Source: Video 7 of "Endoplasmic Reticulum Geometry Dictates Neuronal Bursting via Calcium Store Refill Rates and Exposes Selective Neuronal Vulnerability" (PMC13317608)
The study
The authors grow human cortical neurons (iNeurons) from induced pluripotent stem cells by switching on NGN2. They image calcium in the cytosol and in the endoplasmic reticulum (ER), and ask how the ER calcium store and its refilling relate to neuronal activity.

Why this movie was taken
It tests a drug, BTP2 (10 µM), which inhibits ORAI1 and so blocks store-operated calcium entry, a route by which calcium from outside the cell refills the ER. ER shape is not altered here. The neurons are at about day 28 of differentiation, kept at 37°C and 5% CO2. They carry Neuroburst Orange, an mRuby-based cytosolic calcium sensor under a synapsin promoter, brighter when calcium rises. There is a single panel, labelled Cyto-Ca2+, in false colour from dark purple to yellow. It was filmed on a confocal microscope with a 40× objective, at 2.7 Hz according to the methods. BTP2 is added directly to the well during recording; the text does not give the time of addition. The printed clock runs from 0 to about 254 s. Scale bar 20 µm.

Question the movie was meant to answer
Does cytosolic calcium activity in these neurons differ before and after BTP2 is added, and if so, how?

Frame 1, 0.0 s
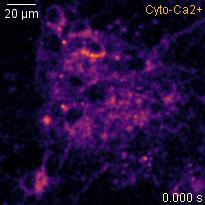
A clump of human iNeurons, with cell bodies packed together and neurites running out to neighbours, is at or near resting calcium, presumably before BTP2 is added. Neuroburst Orange fills the cytoplasm and is dim across most of the clump; the dark ovals ringed by signal are probably nuclei that the sensor largely does not enter.

In neurons generally, action potentials and synaptic input open voltage-gated channels and glutamate receptors, and calcium rushes into the cytosol. Pumps and exchangers then expel it or, through SERCA, load it into the ER, which can release it again through IP3 and ryanodine receptors. When the ER runs low, STIM proteins sense the loss and open ORAI channels in the plasma membrane, supplying calcium for refilling. BTP2 blocks that route, so the experiment asks whether activity depends on it. Weaker refilling could reduce ER-supported transients, but altered excitability could also push activity the other way.

Several sites are brighter: a crescent of cytoplasm against one nucleus, a separate soma below the clump and scattered puncta. These may be local calcium elevations, or simply thicker cytoplasm or more sensor, which one frame cannot separate. No clump-wide calcium rise is under way, so this frame serves as a provisional baseline.

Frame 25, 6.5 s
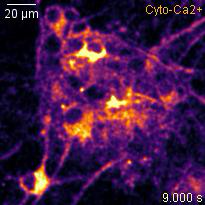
The neurons fire together in what looks like a network burst. Most of the clump stays near resting calcium through 7.5 s on the printed clock, then by 8.25 s Neuroburst Orange has jumped in many somata, including the separate one below the clump, and along neurites leading away from it; the peak comes near 9.0 s. So many distant cells rising within 0.75 s fits synaptically driven action potentials opening voltage-gated calcium channels, probably with glutamate receptors contributing; a calcium wave creeping from cell to cell would usually be slower. ER release may add to the rise, but cytosolic signal alone cannot show that.

One neuron right of the clump's centre acts before the others: it brightens modestly at 3.0–3.75 s, probably from a few spikes, and is back at rest by about 7 s. Its solo activity therefore did not lead directly into the burst.

The burst is uneven, perhaps reflecting differences in spiking or sensor level. Nuclei stay dark, supporting sensor exclusion. The crescent and lower soma clearly belong to responsive cells, whereas a bright punctum at the clump's edge changes little, so it probably marks concentrated sensor. If BTP2 is not yet present, this burst is baseline activity.

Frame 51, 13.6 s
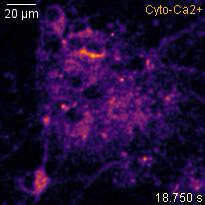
The neurons recover from the burst by clearing calcium from the cytosol, and no second burst follows by 18.75 s on the printed clock. Neuroburst Orange falls steeply between 9.0 and 12.0 s in most somata and neurites, then more slowly, levelling off from about 15 s. Firing has probably stopped, closing the voltage-gated channels, while plasma-membrane pumps and sodium-calcium exchange expel calcium and SERCA returns some to the ER. The sensor's own unbinding may stretch this decay.

Recovery is uneven. Neurites fade early, as expected where a large membrane area serves little cytoplasm, and the separate soma has dimmed markedly by 12.0 s. The crescent cell is still very bright then and settles later. It may have fired longer or cleared calcium more slowly, but its clipped peak could also hide a larger rise. Its residual brightness resembles its starting state, so sustained elevation need not be invoked. The clump-edge punctum persists, supporting concentrated sensor.

This decay cannot show whether ORAI is refilling the ER.

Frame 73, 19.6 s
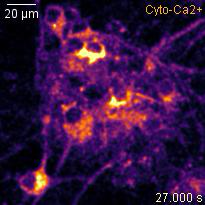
The network fires a second synchronous burst about 16.5 s after the first, which suggests a recurring rhythm. Most neurons stay near resting calcium through 24.0 s on the printed clock, then by 24.75 s Neuroburst Orange has jumped in many somata and neurites, again including the crescent cell and the separate soma. In cultured networks, such pauses usually reflect recovery of synaptic vesicles and decay of potassium currents that hold neurons back; ER refilling could contribute, but is not measured here.

The neuron right of the clump's centre again brightens alone, at 22.5 s, partly fades by 24.0 s, then becomes one of the brightest cells in the burst. It probably fired briefly on its own. Its lead is about 2 s here but was about 5 s before the first burst, so it looks like an early, excitable cell whose activity is not locked tightly to burst onset. Whether it helps recruit the others is open.

By 27.0 s neurites are already dimming while several somata remain bright, repeating the earlier order of clearance. Nothing marks BTP2 addition, so this interval is only provisionally baseline.

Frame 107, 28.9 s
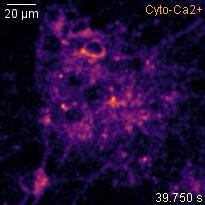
The neurons clear their second calcium load and stay quiet together for about ten seconds, then one cell begins to stir. Neuroburst Orange has dropped in most somata and neurites by 29.25 s on the printed clock. The crescent cell again settles last, by about 31.5 s. This repeated order suggests stable differences between cells in firing or clearance, although its clipped peak could still exaggerate the lag.

At 39.75 s, what appears to be the same neuron right of the clump's centre that rose before the second burst brightens modestly, while most others stay near rest. It may have recovered excitability sooner, through intrinsic firing or local synaptic input; local ER release is also possible. The rise comes about 14 s after burst onset, as before, strengthening the idea of an early-firing cell. If it does help recruit the network, a burst should follow near 42 s.

Clearance and quiescence resemble the first cycle, so no BTP2 effect is evident.

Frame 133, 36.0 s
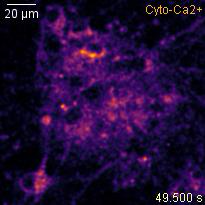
The network fires a third synchronous burst, on the schedule set by the first two. Most neurons are near rest at 41.25 s on the printed clock, and by 42.0 s Neuroburst Orange is high in the crescent cell, the separate soma, much of the clump and distant neurites. The interval is 17.25 s against 16.5 s before, so a shared recovery process probably paces this rhythm.

The early neuron keeps rising after 39.75 s, peaks near 40.5 s and has faded only partly by 41.25 s, so it is still above rest when the burst carries it up again and calcium fills its processes. Its activity leads the burst by about 2 s. Direct synaptic recruitment normally takes well under a second, so it is unlikely to trigger the burst in one step, but sparse firing too weak for this sensor could build from it in other cells. Simply regaining excitability first would look the same.

Neurites and the separate soma clear much of their calcium by 45.0 s, while the crescent cell remains bright past 46.5 s and nears rest by 49.5 s. Timing, clearance and the size of the rise in less clipped cells all match the earlier bursts, so no BTP2 effect is evident.

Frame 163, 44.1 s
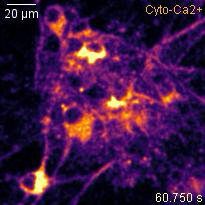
The network rests for about ten seconds, then fires a fourth synchronous burst. From 49.5 to 55.5 s on the printed clock the neurons stay near resting calcium. By 59.25 s Neuroburst Orange is high in the crescent cell, the separate soma, other somata and distant neurites. The spacing is again 17.25 s, so recovery between bursts seems unchanged.

The neuron right of the clump's centre starts to rise at 56.25 s, peaks near 57.75 s and is only partly faded at 58.5 s when the burst takes over, calcium filling its branches. The right-margin cell also creeps up slightly over these seconds, so the early neuron is not quite alone. Its solo rises begin about 2–3 s before each of the last three bursts, so it is reliably early. It may belong to a small group whose sparse firing builds until the network is recruited; early recovery without causation remains equally possible.

The same cells respond on the same schedule and to the same extent, so no BTP2 effect is evident; the drug may not yet be present.

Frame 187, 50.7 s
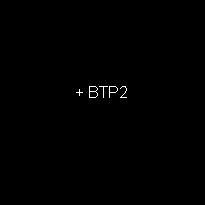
The neurons clear the fourth burst's calcium and are resting together when the card announces BTP2, so all four bursts can now be taken as pre-drug baseline. Neuroburst Orange falls steeply by 62.25 s on the printed clock in the separate soma, the early neuron and the neurites. Most cells are near rest by 63.75–65.25 s, while the crescent cell again settles last, by about 66.75 s. The pumps and exchangers were therefore clearing calcium as before, still without the inhibitor.

The baseline is a synchronous burst roughly every 17 s, preceded by the early neuron at least three times. Undisturbed, that neuron should rise near 74 s and the network near 76–77 s, unless the recording was cut at the card.

No cells are visible during the card, so it shows no drug response. BTP2 must first spread through the well, and blocking ORAI does not itself empty the ER; the store would probably run down gradually through leak and release. An immediate change could instead reflect mixing or off-target effects, since BTP2 is known to act on some TRP channels.

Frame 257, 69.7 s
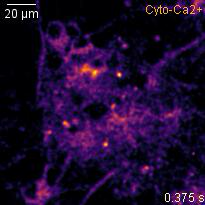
The neurons are together near resting calcium as the post-BTP2 segment opens, so this moment shows neither a network burst nor a large sustained calcium load. Neuroburst Orange is low across most somata and neurites, with the crescent cell still among the brightest and the separate soma modest. The same cells are in view with their usual resting differences.

The whole clump sits about 11 µm from its pre-drug position, and some puncta look brighter than before while others are dimmer, so the dish or focus has been disturbed, presumably by adding the drug. The cells themselves look intact. The haze in cell-free areas is lower too, so small differences in resting brightness from baseline cannot be read as calcium.

Quiet here is not evidence of suppression, because these neurons also rested for about ten seconds between baseline bursts. The ER may still be well filled, since blocking ORAI would probably deplete it only gradually, and this sensor does not report the store.

The printed clock has restarted at 0.375 s, so the delay since addition and the phase of the rhythm are unknown. If the roughly 17 s cycle survives, a burst should come within about that time.

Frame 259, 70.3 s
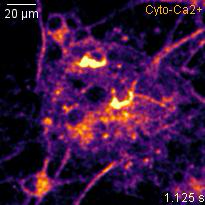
The neurons fire a synchronous burst almost as soon as the post-BTP2 segment opens, so the network can still generate one. Between 0.375 and 1.125 s on the printed clock, Neuroburst Orange rises sharply in the crescent cell, the early neuron and its branches, the separate soma and distant neurites. These are the baseline participants, and a shared rise within 0.75 s again fits synaptic recruitment and voltage-gated calcium entry. The early neuron is already at full brightness while the crescent cell and separate soma are still climbing, which fits its usual early place, although too little time precedes this burst to show whether it rose alone first.

The field jumps back by about 9 µm between these two frames, unevenly, and a punctum beside the crescent cell dims, so movement or focus change may exaggerate or mask some brightness differences, though not the whole pattern. Fluid addition or handling may have caused the movement and could even have triggered the burst mechanically. A scheduled burst is equally possible.

One burst says nothing about rate. An unchanged rhythm predicts another near 18 s; a much earlier one would suggest raised excitability.

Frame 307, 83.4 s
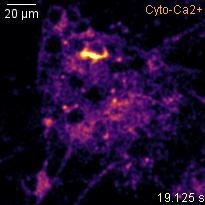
The neurons clear the first post-BTP2 burst and rest until 16.125 s on the printed clock, then the crescent cell begins to fire ahead of the network, close to the 18 s that an unchanged rhythm predicted. The burst was full-sized and Neuroburst Orange fades first in neurites. The separate soma and early neuron stay bright at 4.125 s, and most cells are near rest by 7.125 s, so pumps and exchangers still work at roughly their baseline pace. Over the next seconds the field dims slightly, but so do cell-free areas, so this is mostly optical rather than a fall in resting calcium.

The crescent cell starts up at 16.875 s and by 17.625 s holds at roughly half of its full visible rise through 19.125 s. The early neuron rises only modestly alongside it, and the separate soma and neurites hardly at all. No cell led by so large a calcium rise at baseline. The crescent cell is probably spiking for about 2 s before the others are recruited, either because it has become an early cell by chance or because recruitment of its partners is slower.

BTP2 has therefore not visibly accelerated or silenced the network here.

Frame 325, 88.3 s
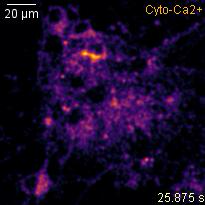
The network completes a second post-BTP2 burst, so synaptic recruitment still works, but fewer cells reach their previous brightness. By 19.875 s on the printed clock Neuroburst Orange is high in the early neuron and its branches, neighbouring somata and distant neurites, about 2 s after the crescent cell began on its own. The separate soma is then only about halfway up and peaks near 20.6 s, and a cell at the clump's right margin peaks near 21.4 s, so these two may be recruited a little later.

The network-wide onset comes 18.75 s after the previous one, against 16.5–17.25 s at baseline, which argues against acceleration and hints at slight slowing. The early neuron rises modestly near 17 s, together with the crescent cell, so its early activity persists but is no longer the most prominent.

Across the field, the calcium rise is about 85–90% of a baseline burst. That may be the first sign of weaker recruitment, although four equal baseline bursts are the only guide to normal variation and focus has changed slightly.

Most cells have lost much of their calcium by 22.875 s, and the crescent cell approaches rest by 25.875 s, so clearance keeps its baseline order. An unchanged rhythm predicts another burst near 37–39 s.

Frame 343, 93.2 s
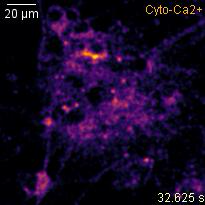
The neurons rest between bursts, except for one that fires or releases calcium alone, earlier in the cycle than usual and without the network following. It is probably the early neuron right of the clump's centre. Its Neuroburst Orange signal is slightly up at 28.125 s on the printed clock, clearly higher at 28.875 s and back near rest by 30.375 s, as expected for a few spikes and rapid clearance, though brief ER release is possible.

At baseline this cell rose about 14 s after burst onset, and a burst came within about 4 s. Here it rises roughly 9–10 s after onset, and the clump is still quiet at 32.625 s. Its activity alone is therefore probably not enough to ignite a burst, perhaps because its partners are still recovering, which weakens the leader-cell idea.

One early event could be chance variation or slightly raised excitability after BTP2. The crescent cell and separate soma show no sustained calcium rise, so a burst near 37–39 s remains the test.

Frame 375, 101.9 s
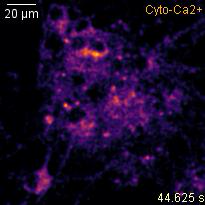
The neurons fire a third synchronous burst after BTP2 on the forecast schedule, so the rhythm is still running, but the burst is smaller. Neuroburst Orange is near rest across the clump at 37.125 s on the printed clock. By 37.875 s it is high in the crescent cell, early neuron, lower clump and neurites, while the separate soma has barely moved; that cell follows by 38.625 s, although it joined with the others in every baseline burst. The field-wide rise is about 75% of baseline, and the separate soma's about two thirds. Recruitment is therefore becoming weaker and looser, perhaps through falling synaptic drive.

The field shifts by about 6 µm as the burst begins and returns by 43.875 s. Handling or fluid movement may have coincided with it, so focus could account for part of the loss, and the drug may have reached the cells in stages.

The post-drug intervals are 18.75 and 18.0 s, against 16.5–17.25 s at baseline: slightly slower, and clearly not faster. The early neuron flickers up at 36.375 s. Its lone event near 29 s neither triggered the network nor visibly delayed it, so the pacing probably lies in recovery shared by many cells.

The crescent cell is near rest by 44.625 s, so clearance looks intact. An unchanged rhythm predicts a burst near 54–58 s.

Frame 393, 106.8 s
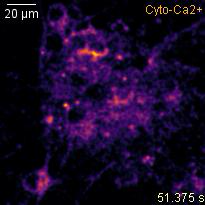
The neurons stay in the quiet phase after their third post-BTP2 burst, with no cell clearly firing between 44.625 and 51.375 s on the printed clock. Neuroburst Orange only flickers around its resting level in the early neuron, the crescent cell, the separate soma and the neurites, so voltage-gated entry is probably low and the burst's calcium load has largely been cleared.

The early neuron does not repeat its lone rise of 9–10 s after burst onset. A very brief event could fall between frames, but its absence makes the event near 29 s look more like chance variation than a lasting gain in excitability under BTP2.

Resting signal neither climbs nor visibly sags, so cytosolic calcium looks balanced with ORAI presumably blocked. A slowly emptying ER could still be hidden behind that balance. The silence is no longer than a normal pause, and a burst near 54–58 s remains the test.

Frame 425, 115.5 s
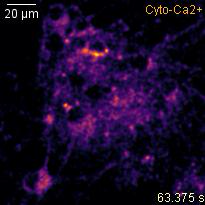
The neurons fire a fourth post-BTP2 burst on the forecast schedule, but it is clearly smaller and less synchronous than baseline. They are near rest at 52.875 s on the printed clock. The early neuron stirs at 54.375 s, then by 55.125 s Neuroburst Orange is rising in the crescent cell, the early neuron and its branches, and neurites. The field-wide rise reaches only about 60% of baseline, and the early neuron falls well short of its earlier peak.

The separate soma is still at rest at 55.875 s and peaks at 57.375 s, when the neurites are already fading. At baseline it rose in step with the crescent cell; it lagged by about half a second in the previous burst and by about 1.4 s now. Progressively later and weaker recruitment suggests that synaptic drive onto it, or its excitability, is falling.

The rhythm holds while bursts shrink: the three post-drug intervals average 18.0 s, against 17.0 s at baseline. Pacing and recruitment may therefore depend on different processes.

Most cells are near rest by 61.875 s and the crescent cell by 61–63 s, so clearance looks intact. Gradual loss is what a slowly emptying ER would predict, assuming effective ORAI block, but the store is not measured. The next burst is due near 72–74 s.

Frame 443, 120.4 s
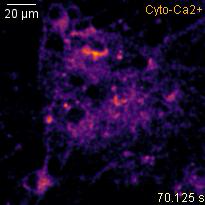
The neurons stay together in the quiet phase after their fourth post-BTP2 burst, and no network burst has begun by 70.125 s on the printed clock. Neuroburst Orange remains near rest in the crescent cell, the separate soma and the neurites. It neither drifts up nor visibly sags, so calcium entry and removal still look balanced.

The early neuron shows only brief flickers, near 67 and 69.4 s and back at rest between them. A spike or two would fit, and the times, roughly 12–14 s after the last burst began, are close to its baseline lead. The rises are no larger than its ordinary fluctuation since the drug, however, so they cannot be counted as events.

Silence is not yet evidence of BTP2 suppression, because the burst is due only near 72–74 s. The previous bursts had been shrinking on a kept schedule, so the size and membership of the next one will say more than its timing. A further loss of late cells such as the separate soma would point to failing recruitment.

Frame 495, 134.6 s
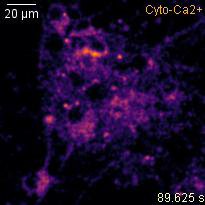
The neurons fire a fifth post-BTP2 burst on schedule, but it is a partial one. At 73.875 s on the printed clock Neuroburst Orange is up in the early neuron, somata low in the clump and several neurites, while the crescent cell is still at rest; the crescent cell joins by 74.625 s and peaks near 75.4 s, below its earlier level. The field-wide rise is only about 40% of baseline. The separate soma does not respond at all, and the soma at the top of the clump hardly does, although both joined every earlier burst. The cells that drop out first include one of those recruited late in the preceding bursts, so recruitment now fails where it had already weakened.

Falling synaptic drive or excitability would explain this, perhaps as ER stores run down. The interval is 18.75 s, so the pacing of the rhythm is largely intact.

The crescent cell is near rest by about 80 s, so clearance still works. Between about 87 and 90 s a soma low in the clump brightens slightly on its own while the rest stay quiet, so some cells probably still fire outside bursts. A burst is due near 91–95 s; a weaker one would continue the decline.

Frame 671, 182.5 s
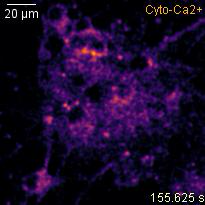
The network's bursts fade out, yet their beat does not. A sixth event begins at 93.375 s on the printed clock, 18.75–19.5 s after the fifth, and reaches only about 20% of a baseline burst. Neuroburst Orange rises together in the crescent cell, the early neuron, the lower somata and faintly in neurites; the separate soma and the top soma do not take part. About 18.75 s later, at 112–115 s, the early neuron brightens clearly and the lower somata and some neurites slightly, while the crescent cell has dropped out. Fainter rises follow near 131 and 149 s in the early neuron and lower somata, under a tenth of baseline size and near the limit of detection.

So a small core probably keeps firing on the old schedule while the rest of the network can no longer be recruited. Pacing may survive in these cells, with synaptic drive or excitability too weak to spread it. Gradual ER depletion with ORAI blocked would fit; in sensory neurons, store-operated entry itself depolarises the cell and raises firing (PMC5742109). Off-target effects, handling or light exposure remain possible.

Resting signal is preserved, arguing against calcium overload.

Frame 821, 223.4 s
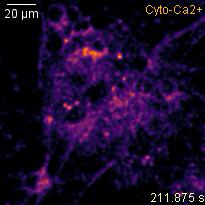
No network burst occurs, and what remains of the rhythm sinks into the noise. From 155.625 to 211.875 s on the printed clock Neuroburst Orange stays near rest in the crescent cell, the separate soma and the neurites, with no full or partial burst at any point. Very faint rises near 166 and 184 s, about 17–18 s apart and about a twentieth of a baseline burst, continue the earlier spacing and involve mainly the early neuron and lower somata. They are barely above noise, and after 184 s no regular beat can be made out.

The early neuron also brightens modestly for about a second near 194.6 s and fades by 196 s, perhaps from a few spikes or local ER release, though this is close to its ordinary fluctuation. Some excitability may therefore survive while recruitment fails.

Weakened synaptic drive or reduced excitability would fit, perhaps as ER stores run down without ORAI refilling. BTP2 also affects TRPM4, TRPC3 and TRPC5 channels (PMC10055512), so an off-target cause remains open, as does prolonged imaging. Resting signal drifts up only slightly in the crescent cell and neurites, with no sustained calcium load.

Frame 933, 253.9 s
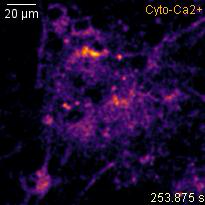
The network ends the recording quiet: no burst, full or partial, appears from 211.875 to 253.875 s on the printed clock. Neuroburst Orange only flickers around rest in the crescent cell, separate soma and neurites, and the early neuron shows no clear transient. Even the faint beat is no longer detectable.

Resting signal, however, creeps upward. Since about 150 s the crescent cell and the early neuron have brightened by roughly 15%, and the separate soma and neurites slightly too, while a fixed punctum at the clump's edge has not. Resting cytosolic calcium may be rising a little, as a leaking store or weaker SERCA uptake could produce, but a slow focus drift could give the same picture. It is far below the calcium load of a burst. The cells have therefore not lost their sensor signal; what is missing is the burst.

Cytosolic activity therefore does differ after BTP2: bursts keep their roughly 18 s schedule while shrinking step by step, then disappear. That gradual loss fits ER stores running down without ORAI refilling, weakening recruitment. However, the ER was not measured here, and off-target TRP effects, handling or prolonged imaging could also quiet the network without a vehicle control.

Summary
These neurons are a synaptically coupled network. During bursts, spikes probably open voltage-gated channels and calcium enters the cytosol; pumps, exchangers and SERCA then clear it. Before BTP2, somata and neurites rise together within 0.75 s at 8.25, 24.75, 42.0 and 59.25 s on the printed clock. The four bursts are equal in size and clear within about 6–9 s, the crescent cell last. One neuron repeatedly rises 2–3 s before the others.

After the BTP2 card the clock restarts. Bursts begin near 1, 20, 38, 55, 74 and 93 s. The first is full-sized; the next five are about 85–90, 75, 60, 40 and 20% of baseline. The separate soma joins late, then not at all from the fifth burst. A still smaller event at 113 s lacks the crescent cell, and faint rises near 131, 149, 166 and 184 s continue the spacing at the edge of detection. Resting signal creeps up slightly late on; it neither collapses nor surges.

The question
Yes, activity differs. Bursts about every 18 s (17 s before the drug) shrink steadily from the second post-card burst, lose synchrony and members, and are gone as network events after 93 s, for the remaining 160 s. The movie answers clearly that activity falls gradually, but only partly whether BTP2 causes it, and it does not show the mechanism. In the paper's other movies the SERCA blocker CPA stops these bursts and washout restores them, so they do depend on the ER store; ER calcium was not measured here. The field jumps at 0–1 s and again at 38–43 s, perhaps from handling, so the effective time of addition is uncertain. In the paper's untreated culture, three bursts also dim by about 15% within a minute on its display, so some run-down may be unrelated to the drug. Off-target effects on TRPM4, TRPC3 and TRPC5 (PMC10055512) remain possible without a vehicle control.

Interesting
1. Burst size falls to a tenth or less while the spacing stays at 17–19 s. Pacing and recruitment may depend on different processes, with recruitment failing first. Confident down to 113 s; the later beat is small but regular between 120 and 195 s. Test with longer whole-field recordings, paired ER and cytosolic sensors, vehicle and ORAI1 knockdown.

2. Cells drop out in order: the separate soma and top soma by 74 s, the crescent cell by 113 s, the early neuron and lower somata last. The separate soma lagged the crescent cell by about 0.1 s at baseline, 0.6 s at 38 s and 1.4 s at 55 s before failing, as weakening synaptic drive would predict. The early neuron may keep its own excitability; a leader role is not shown. Test by driving or silencing it optogenetically, with and without glutamate receptor blockers.

3. The crescent cell repeatedly settles last. It may fire longer, or have weaker pumping or stronger buffering. Fairly sure of the order, unsure of the cause, because its peaks are clipped. Test by patch recording with unsaturated imaging, then blocking SERCA or sodium-calcium exchange.

